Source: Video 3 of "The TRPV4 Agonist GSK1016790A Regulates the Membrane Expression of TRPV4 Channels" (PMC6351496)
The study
The authors use TIRF microscopy, calcium imaging, BRET and surface biotinylation in HEK293 cells and human endothelial cells to ask how TRPV4 traffics to and from the plasma membrane, and what the agonist and blocking dynamin do to it.

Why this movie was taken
It is the untreated control in a set that also has cells given agonist, dynasore (dynamin inhibitor), or both. HEK293 T-REx cells stably express TRPV4 tagged with Venus at its C-terminus. The single greyscale channel is Venus fluorescence; TIRF lights only a thin layer at the cell's lower surface, so brightness reports tagged channel at or very near that membrane. 100× objective, 37 °C, acquired at 10 Hz per the methods. Scale bar 5 µm. The file opens with a text card. A clock at lower right is cut off at the edge (last frame 01:20) and its units are not stated.

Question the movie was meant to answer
Without any drug, how does the TRPV4-Venus signal near the membrane behave over time, in overall brightness and in individual spots?

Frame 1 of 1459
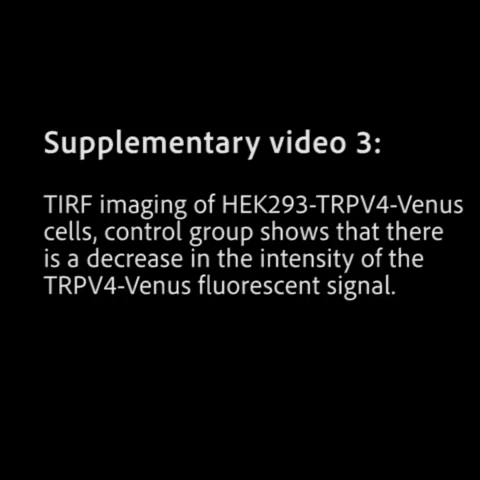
TRPV4 is a calcium-permeable cation channel built from four subunits, and these HEK293 cells make it continuously with Venus on its C-terminus. That tail faces the cytosol, so Venus marks the channel both in the plasma membrane and in vesicles lying within roughly 100-200 nm of it, and TIRF alone cannot fully separate the two pools. From other work, the surface pool of such channels is a balance: secretory and recycling vesicles deliver channel by fusing with the membrane, while endocytosis, much of it needing dynamin to pinch vesicles free, takes it back. With no agonist or dynasore, this movie should show that balance at rest, the baseline for judging what channel activation or blocked scission changes.

No cell is visible yet, so the frame says nothing about the channel's present distribution. The title card gives the authors' reading, that Venus signal falls in controls; I treat that as a claim to test. A real fall could mean net removal of channel from the near-membrane layer, but bleaching of Venus under repeated illumination, or focus drift, would also dim it. Bleaching should act gradually and fastest where the light is strongest, so it need not be even across the cell, whereas trafficking would probably make individual spots appear, move or vanish independently.

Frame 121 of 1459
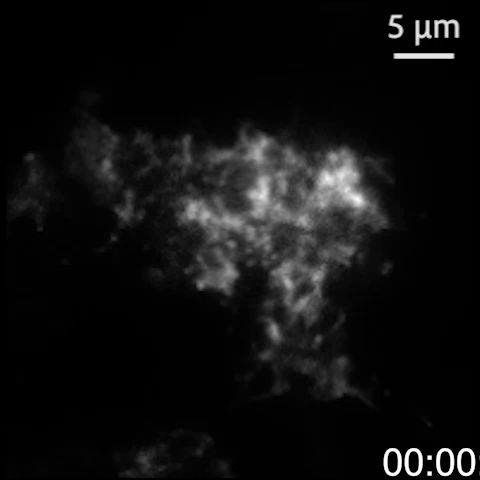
At rest, the HEK293 cell already holds much TRPV4-Venus at or near its lower membrane, so the constitutive supply has stocked this layer without agonist. The channel is far from uniform: it forms bright patches, one of the strongest beside a free edge, and a mesh of small spots and short strands around dim areas a few micrometres wide. Some of this pattern is probably contact, since TIRF excitation falls steeply with distance and arched membrane looks dim even if channel is present. The spots could be vesicles or channel clusters, and the strands might be cortical endoplasmic reticulum, where overexpressed channel often lingers; a single view cannot decide. Thin processes at the cell's margin also carry Venus, and because they have little room for internal organelles, their signal is probably true plasma-membrane channel. Adjoining footprints are dimmer, through lower expression or looser attachment. This is the starting distribution; no trafficking can be read yet.

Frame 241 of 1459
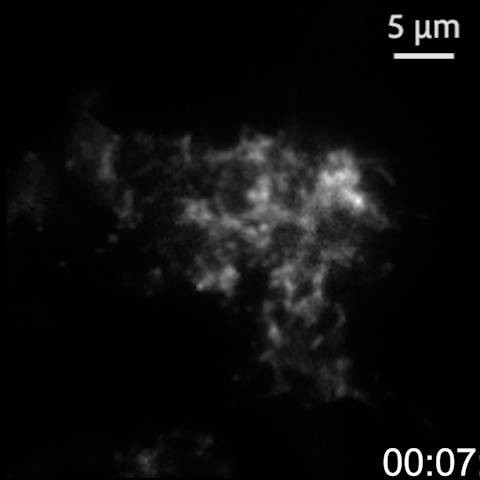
The resting cell adds one compact TRPV4-Venus spot to an otherwise lasting pattern. In mid-cell, beside a dim area, a spot condenses in the second half of the interval and is sharp by the end, while the strong patch beside the free edge and the main dim areas hold their places. It builds at one place over a couple of clock counts with no spreading signal, which suits a vesicle settling near the membrane or channel clustering better than a fusion that empties into the surface. From other work on resting HEK293 cells, TRPV4 often sits as higher-order oligomers confined to nearly immobile membrane domains (PMC8395219), so a lasting cluster is plausible.

In the narrower lobe, a nearly straight strand grows a curved outer end and becomes a hook. That points to a flexible membrane tubule or surface process, not to fusion or scission.

The last frame is about a fifth dimmer everywhere at once, but before it the main cell's average is level: mid-cell is slightly lower and the narrower lobe slightly higher. No net loss of channel can be read here.

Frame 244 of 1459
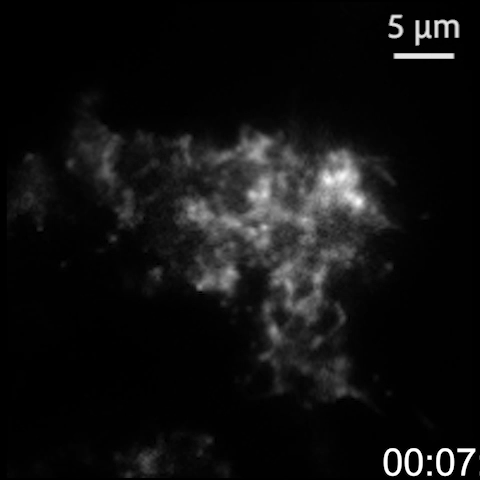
The resting cells did not measurably redistribute TRPV4-Venus here. Signal rises together in the main cell, its neighbours and the thin processes within three frames, while patches, strands and dim areas keep their places. Exocytosis would probably add channel at scattered sites on each cell's own schedule, so a rise shared by separate cells points to a change in excitation, focus or video encoding.

The rebound matters for the baseline: bleached Venus would not normally recover this way, so the preceding dip was neither bleaching nor endocytosis. The new mid-cell spot and the hooked strand in the narrower lobe both persist through the brightening, so they look like real membrane structures. Net loss of channel must be judged over much longer spans.

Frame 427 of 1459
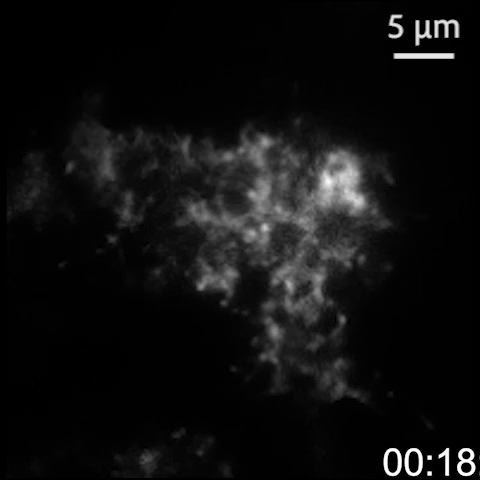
The resting cell keeps its near-membrane store of TRPV4-Venus in place while small membrane structures within it turn over. The mesh and main dim areas persist, but the upper part of the patch beside the free edge opens into a rim around a dim centre, while its bright knob nearest the edge stays. Channel at the centre may have spread or moved deeper, or the membrane may have lifted slightly.

The compact mid-cell spot holds its position and contrast for nearly all of the interval. That suits a tethered vesicle or stable channel cluster better than a fusing vesicle, which would probably flash and disperse. The hooked strand in the narrower lobe comes and goes in contrast and ends mostly as a bright bead with a faint tail, so a membrane tubule is probably moving or tilting partly out of the TIRF layer; scission is not shown.

Mid-cell dims by about a tenth, but the narrower lobe and the neighbour beside the broad lobe brighten by about as much, so the whole footprint stays level. That is a shift in balance between regions, not a general loss; bleaching strongest at the centre of illumination or a change in membrane contact could cause it.

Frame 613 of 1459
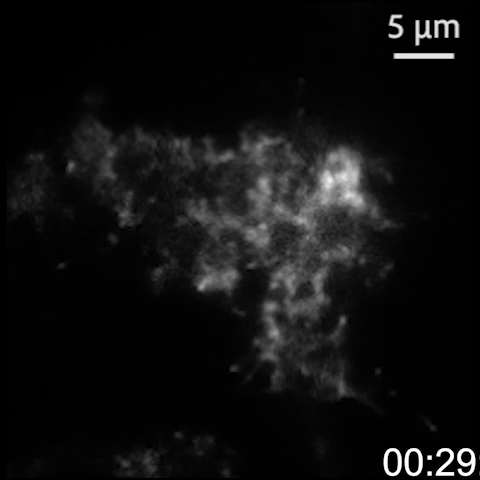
The resting cell keeps its broad TRPV4-Venus layout while one small structure slowly weakens. The compact mid-cell spot stays put but loses contrast through the interval and is only a faint remnant of itself by the end, while nearby patches keep their shape. A vesicle moving slightly inward or a cluster dispersing could cause this; no spreading flash is resolved, and the gradual fade leaves some room for bleaching.

In the narrower lobe, the hook loses its curved outer end, and from its bright bead a thin strand extends inward and joins what had been a separate inner spot. That supports a flexible tubule or surface process lying flatter in the TIRF layer. The patch beside the free edge keeps its dim-centred rim, and its knob weakens.

On the process above the upper margin, a bead creeps outward by roughly 0.8 µm. It could be membrane cargo or a bulge carried along the process, or the process itself advancing.

The main cell's average is unchanged, while the narrower lobe and neighbouring cells brighten somewhat. Net retrieval is not shown.

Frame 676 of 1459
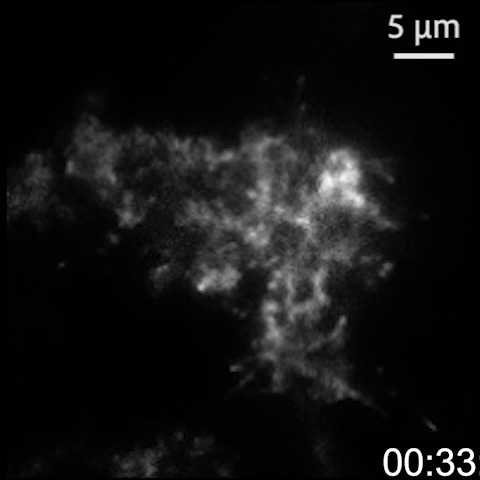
The resting cell strengthens TRPV4-Venus at one small site while the earlier mid-cell spot finishes fading. Where several strands meet in mid-cell, near the patch beside the free edge, an elongated compact spot already present gains contrast modestly and then stays, while most surrounding mesh keeps its shape. Slow strengthening without a spreading flash suits channel clustering, a vesicle settling near the membrane or tubules converging there; it does not demonstrate insertion.

In the narrower lobe, the strands around a small dim area form a clear frame, and the flexible strand keeps its bright outer part with a fainter line reaching inward. It is not losing material by scission.

Venus rises by roughly a tenth across the main cell, the narrower lobe and the neighbouring cells. A rise shared by separate cells is probably optical or a display change rather than delivery, and it hides any slow loss.

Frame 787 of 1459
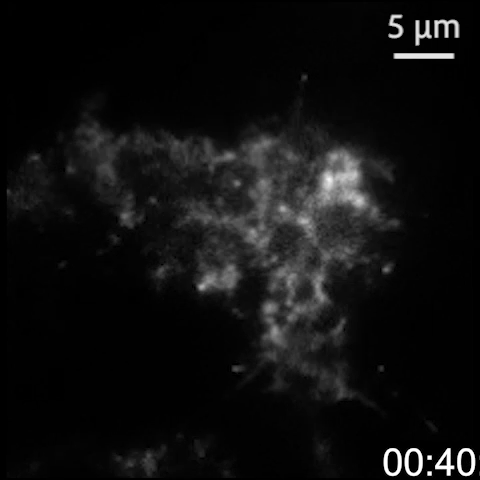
The resting cell brings two more compact TRPV4-Venus structures into the TIRF layer while the rest holds its level. Beside the junction spot, faint signal condenses within about one clock count into a distinct second spot in the first third of the interval and then stays, which suits a vesicle settling near the membrane or channel clustering. The other appears late and comparatively abruptly inside a dim area of the upper mid-cell, away from bright strands, shifting by a few tenths of a micrometre as it brightens. A carrier arriving from deeper cytoplasm is probably the simplest explanation, but no spreading signal shows that it fused.

Both rise at their own times against nearly constant surroundings, so a shared optical change cannot explain them. The first junction spot persists but becomes less prominent.

In the narrower lobe, the strand's inner part fades while its outer part stays bright, probably as it tilts, and the lower edge of the strand frame becomes more beaded. The last frame is dim in all cells at once, but the average level before it has not fallen, so net retrieval is not shown.

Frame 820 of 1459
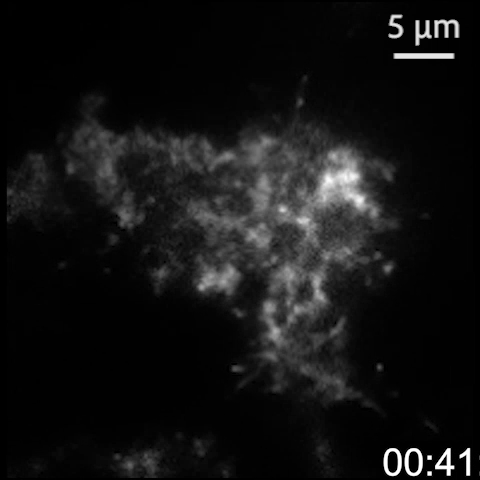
The resting cell keeps both of its recent TRPV4-Venus arrivals, although one weakens. The spot that appeared abruptly in the upper mid-cell dim area peaks at the start, loses roughly half of its excess brightness over about two clock counts, and is still present at the end in the same place. A partial fall to a lower plateau could mean a vesicle backing slightly away from the membrane, or a fusion that releases only some of its channel; no spreading signal is resolved, so neither is shown. The spot beside the junction stays put, more like a tethered vesicle or stable cluster.

In the narrower lobe, the flexible strand is again nearly straight with a fainter line running inward. On the upper marginal process, the tip bead weakens and one nearer the cell body emerges; inward transport is possible, but so is tilting. Venus dips and then rises across neighbouring cells too, so that rebound is probably optical, not net delivery.

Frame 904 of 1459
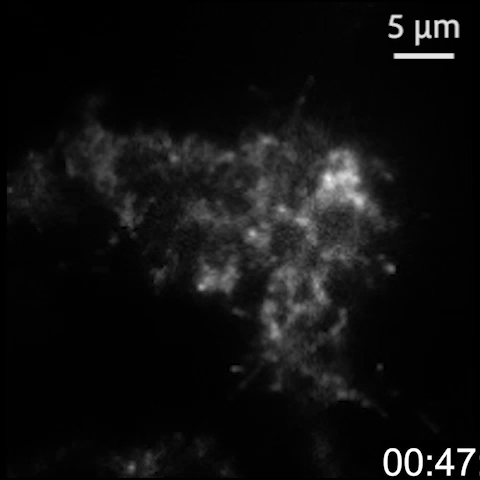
The resting cell concentrates TRPV4-Venus into a few compact sites while the signal around them fades. In mid-cell, below the persistent junction spots, a diffuse patch develops a distinct bright core by about mid-interval and keeps it to the end. The outer corner of the patch beside the cleft also stands out more as the rest of that patch dims, and a new small spot appears late near the upper edge of the broad lobe. Channel clustering or vesicles settling near the membrane could explain all three. The gradual sharpening of the first does not look like a fusion flash, and none shows spreading signal.

In the narrower lobe, the straight strand bends back into an upturned hook, and the upper marginal process swings slightly, so both look like flexible structures moving rather than being cut.

Venus ends lower in the main cell and its neighbours. That shared decline fits bleaching or focus as well as endocytosis, but neither readily explains local gains against it.

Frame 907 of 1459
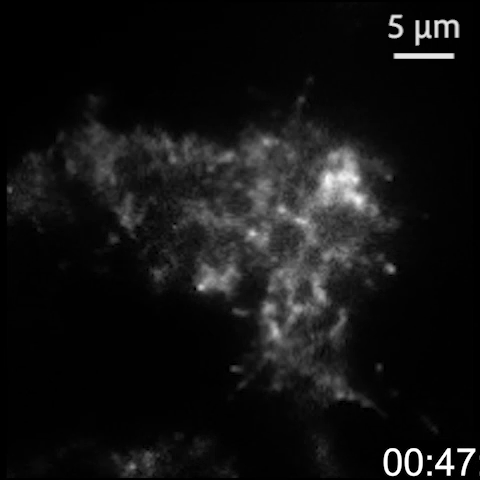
The resting cell did not measurably redistribute TRPV4-Venus over these three frames. Signal lifts and fine texture sharpens together in the main cell, its neighbours and the thin processes, while patches, strands and dim areas stay in place. As with the earlier three-frame rebound, that points to focus, excitation or video encoding rather than a burst of exocytosis, and single dim or bright frames should not be read as loss or delivery of channel.

The bright core in mid-cell, the two junction spots and the outer corner of the patch beside the cleft all survive this shift, which strengthens the case that they are real clusters or tethered vesicles. The small spot near the upper edge of the broad lobe also stays at its place, although its surroundings brighten around it. The hook in the narrower lobe keeps its upturned end, supporting real bending of that structure.

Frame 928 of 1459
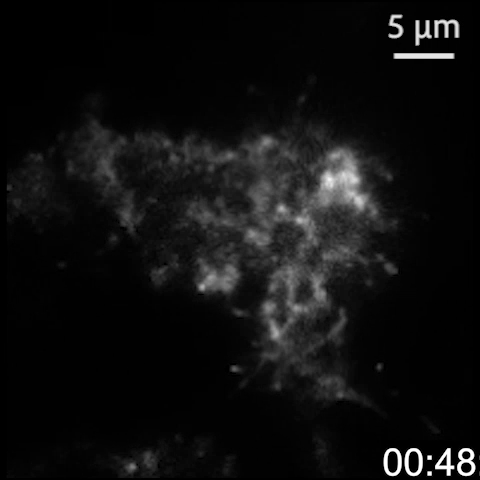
The resting cell holds most of its compact TRPV4-Venus sites while its one free-standing arrival fades. The spot in the upper mid-cell dim area, faint for several clock counts, is by the end only slightly brighter than its surroundings. It has kept its place without a spreading flash, so a vesicle withdrawing gradually or a cluster dispersing would fit better than a sudden fusion. The mid-cell core dips in sharpness in the last frame but keeps its place, and the two junction spots, the outer corner of the patch beside the cleft and the spot near the upper edge of the broad lobe remain.

In the narrower lobe, the hook begins to open into a straighter strand, with a faint line still running inward from it, again more like a flexing tubule or surface process than a cut one. The bead on the margin below the free-edge patch becomes elongated, as though two beads were separating, probably as its process tilts into the TIRF layer. The cells' average levels are unchanged, so the lower last frame is only a shared dip and net retrieval is not shown.

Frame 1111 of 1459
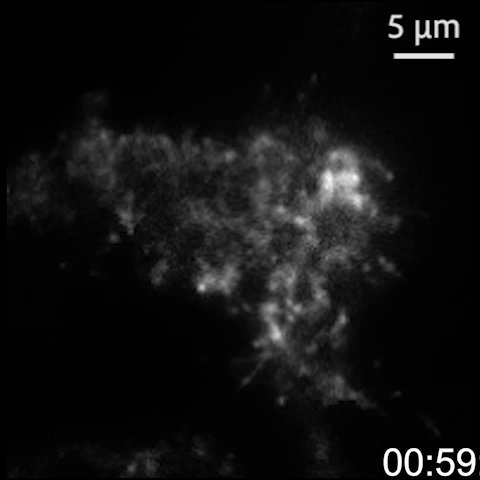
The resting cell disperses one TRPV4-Venus site while keeping others within a few micrometres. The mid-cell core stays compact for most of the interval, then spreads into its diffuse patch and is largely lost over the last two or three clock counts. The upper mid-cell spot is gone early on. The upper junction spot and the outer corner of the patch beside the cleft persist, so shared dimming cannot be the whole cause. Channel spreading sideways or vesicles moving inward, perhaps through endocytosis, would both fit, and no scission is resolved.

The patch beside the free edge rearranges more than it empties: its signal forms a clearer bar beneath a dim-centred ring, probably through changing membrane contact or channel redistribution. On the cleft side of the narrower lobe, a thick strand's lower end brightens relative to the rest of the cell. The strand frame's lower edge is beaded, and the inward line fades to separate spots; tubules could be fragmenting or tilting.

Marginal beads fade at some sites and one appears below the lobe, suggesting moving processes. Venus falls by about a tenth in the main cell and by more in its neighbours, though hardly in the narrower lobe. A shared optical change or bleaching fits that as well as retrieval does.

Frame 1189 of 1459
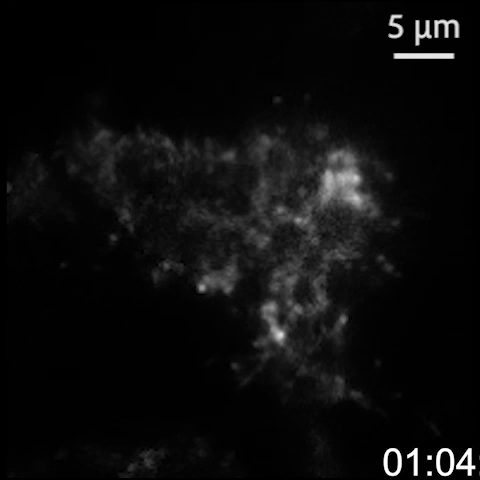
The resting cell concentrates TRPV4-Venus at a site on the cleft side of the narrower lobe. There, the lower end of a thick strand, bright since the first view of the cell, tightens into a compact core by mid-interval and stays the most prominent spot in the lobe while the nearby mesh fades. Channel crowding, clustered vesicles or closer membrane contact would all fit; no spreading flash or pinching off is resolved. The outer corner of the patch beside the cleft persists, again more like a tethered or clustered site, whereas the upper junction spot weakens toward its surroundings late on.

The bead below the lobe brightens, then disappears abruptly near the end, and beads emerge late above the upper margin, consistent with processes moving through the TIRF layer. Venus drops by nearly a third in the last frame alone, in neighbours too, so that fall is almost entirely optical or from encoding; the average before it is level, and net retrieval remains unproven.

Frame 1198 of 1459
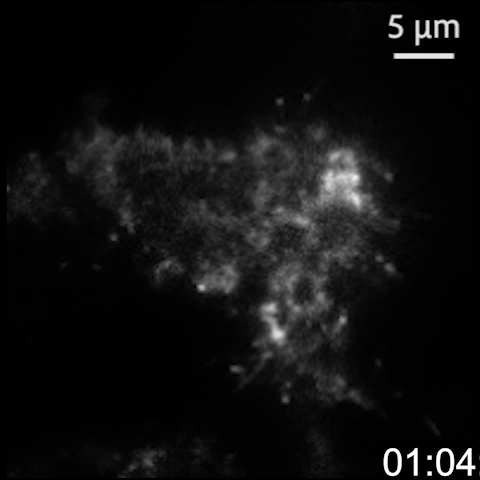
The resting cell keeps its TRPV4-Venus distribution while its thin processes move in and out of the TIRF layer within one visible count of the clock. The bead below the narrower lobe is back almost at once and stays, and the two beads above the upper margin sharpen, with a faint line now near one of them. This speed suits flexing processes better than delivery of new channel.

In the narrower lobe, the compact core persists but dominates less as the upper end of its strand brightens. Channel may be shifting along the strand, or its membrane may be tilting toward the glass; the change is too brief to choose. The upper junction spot becomes a short bar, probably a tubule or neighbouring clusters, with no spreading flash.

Signal and fine texture partly recover across neighbouring cells too, so the last drop was mainly optical. The free-edge patch keeps its bar beneath the ring.

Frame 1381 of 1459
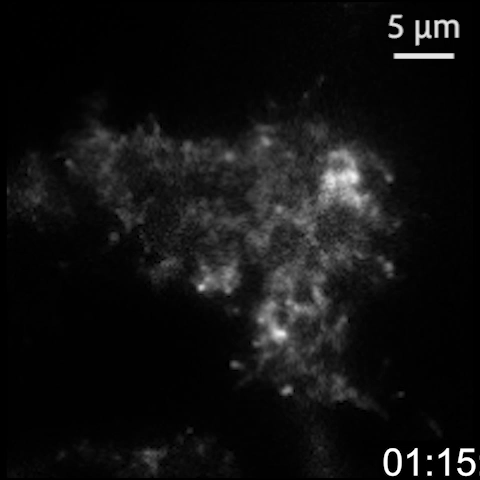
The resting cell disperses TRPV4-Venus from one end of a membrane strand while holding it at the other. On the cleft side of the narrower lobe, the strand's upper end stays bright at first, then spreads from about mid-interval into a looser mesh that ends as a small loop around a dim spot, while the compact core below remains. Tilting of the whole strand would probably not split it this way; sideways channel spread or rearranging tubules fits better, and retrieval of a little channel cannot be excluded.

The short bar at the mid-cell junction breaks into faint spots, so I would now call it reversible crowding, while the other spot beside that junction sharpens again in the second half. A vesicle settling or renewed clustering could explain the gain; no fusion flash is visible. The corner of the patch beside the cleft persists throughout.

The lobe's flexible strand lies straight, and a second fine strand meets it at an angle before the pair blurs. The beads above the upper margin fade, while the one below the lobe comes and goes and ends bright.

Overall Venus rises somewhat, most clearly in the narrower lobe but also in neighbouring cells. This interval therefore shows local turnover without net loss, and the shared part of the rise is probably not delivery.

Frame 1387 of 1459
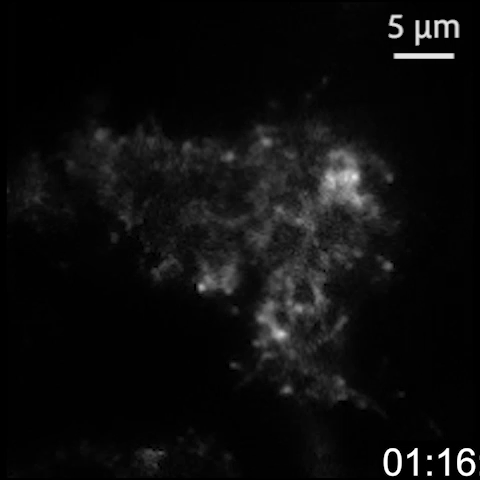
The resting cell shows no secure redistribution of TRPV4-Venus here. Signal drops abruptly by about a quarter in the main cell, its neighbours and the thin processes, after being almost unchanged at first. Endocytosis in separate cells would hardly be timed together like this, so excitation, focus or video encoding probably causes the fall.

Compact spots along the upper margin of the broad lobe stand out more against the dimmer membrane, but they were already there before the drop and have not moved, so they are longer-lived sites, not new arrivals.

In the narrower lobe, the loop of mesh above the persistent bright core keeps its place, although its far side is harder to see in the dim frame. The flexible strand is again nearly straight, so its earlier blurring was probably not disassembly. The corner of the patch beside the cleft also persists, favouring a stable site.

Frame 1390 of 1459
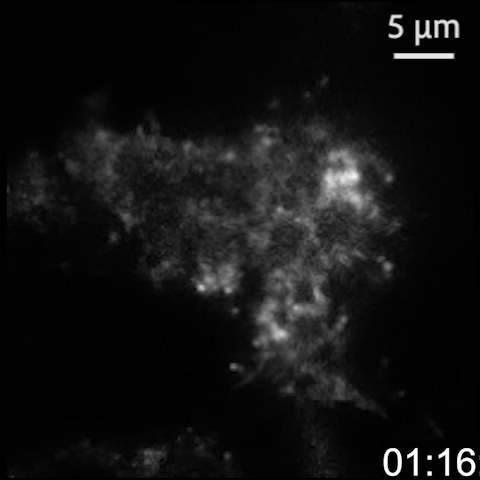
The resting cells did not measurably change their overall TRPV4-Venus store. Signal returns together in the main cell, its neighbours and the thin processes within three frames, so the preceding fall was optical rather than channel retrieval. The compact spots near the upper margin of the broad lobe stay in place as the membrane around them brightens again.

Against the shared rise, the bead below the narrower lobe loses much of its contrast while the one on its cleft side sharpens, probably because separate processes tilt out of and into the TIRF layer. The lobe's flexible strand ends in a brighter bead, with a second fine strand meeting it, a difference too brief to call bending. The loop in the cleft-side mesh is still there. The strand frame's lower edge looks more continuous, but this could be recovered detail as easily as joined tubules.

The bright core in the narrower lobe and the outer corner of the patch beside the cleft persist, favouring longer-lived channel sites.

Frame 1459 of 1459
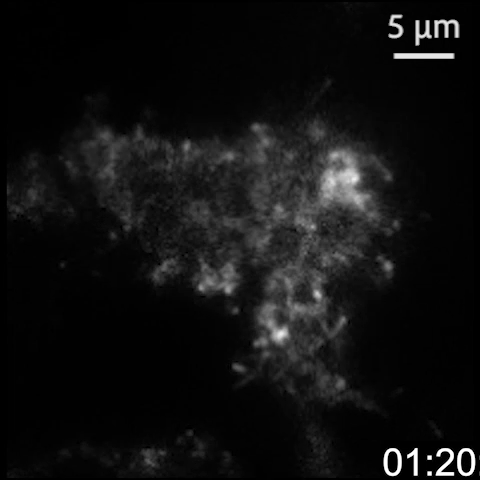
The resting cell ends the movie still exchanging TRPV4-Venus locally. On the free-edge side of the strand frame in the narrower lobe, one strand's signal gathers into a compact spot over the second half of the interval and stays. Its gradual build-up suits clustering along the strand or a settling vesicle more than a fusion flash. In the patch beside the cleft, a second spot on the side toward the cleft brightens until it matches the outer corner, which itself dims a little but persists. The narrower lobe's bright core persists.

The beads above the upper margin give way to one fine line at the end, supporting a surface process rather than separate vesicles.

Across the movie, Venus does not fall evenly. Mid-cell loses about a third of its brightness and the free-edge patch about an eighth, while the narrower lobe gains about three quarters and the neighbouring cells also end brighter, so the whole footprint stays nearly level. Grain at a given brightness grows meanwhile, as if the display had been scaled up while the true signal fell. The untreated baseline is therefore local turnover within a lasting pattern, and this file cannot show whether channel was lost overall; bleaching strongest in mid-cell could explain much of the pattern.

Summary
TRPV4's surface pool reflects delivery by secretory and recycling vesicles against removal by endocytosis. TIRF reports channel in the lower membrane plus nearby vesicles or ER, without cleanly separating them. The untreated cell holds a lasting large-scale pattern: a strong patch beside the free edge, a finer mesh and Venus-bearing thin processes, all recognisable at clock 00:29, 00:47, 01:04 and 01:20. Within it, small sites turn over. A mid-cell spot condenses by frame 241, holds to about 427 and fades out after 613. A second junction spot forms near frame 710. A spot in an upper mid-cell dim area appears by frame 787, drops to a lower plateau by 820 and fades near 940. A mid-cell core sharpens by 00:47 (frame 904), stays to about 1070 and has dispersed by 1111. A site on the cleft side of the narrower lobe is bright from the start, dominates by frame 1189 and lasts to 01:20. The lobe's flexible strand repeatedly bends and straightens. The whole footprint's brightness stays nearly level, but mid-cell dims by about a third while the narrower lobe brightens by about three quarters. No fusion flash or scission was resolved.

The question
Partly answered. The title card's decrease is visible only in part of this file: mid-cell falls (compare frames 250, 613, 1198 and 1459) and the free-edge patch falls slightly, while the narrower lobe and neighbouring cells end brighter. The absolute trend cannot be trusted. Grain at a given brightness roughly doubles in variance, which suggests the display was scaled up as signal fell, so a true loss may be hidden and the gains at the margins need not be delivery. Single-frame dips and rebounds shared by separate cells (frames 241-244, 904-907, 1387-1390) are optical or from encoding. In the companion movie with dynasore alone, Venus falls smoothly to about half over seven minutes; since dynamin should be inhibited there, bleaching probably contributes to declines in this set. Individual spots behave independently: some gather within one or two clock counts, some disperse and some last for most of the movie. That supports local turnover, but cannot distinguish vesicle traffic from clustering or membrane movement. Net endocytosis is not shown, and one main cell cannot define the control.

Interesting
First, Venus loss is centred on mid-cell and grades outward: among areas equally bright at the start, those at the centre fall to less than half, while those a few micrometres out keep most of their signal. Bleaching under a beam brightest at mid-cell would do this, so would lifting of the cell's centre or channel moving outward. I am fairly sure of the gradient, unsure of its cause. Raw intensities, a membrane marker, and a fixed cell under the same light would test it.

Second, the narrower lobe's core sits on a strand end bright from the first view, and it strengthens from about 00:47 while neighbouring sites fade. From other work, resting TRPV4 in HEK293 cells forms higher-order oligomers in domains about 150 nm wide that hardly move (PMC8395219), so clustered channel is one candidate; a clathrin structure, an adhesion or an ER-membrane contact are others. I am fairly sure it persists, unsure of its identity. Two-colour TIRF with clathrin, paxillin or ER markers, plus FRAP, would help.

Third, the lobe's strand bends, shortens and re-extends repeatedly, so apparent loss there need not be scission. It may be a cortical tubule or a surface process; I am confident only of reversibility. ER and membrane markers, then mild microtubule or actin disruption, could decide.

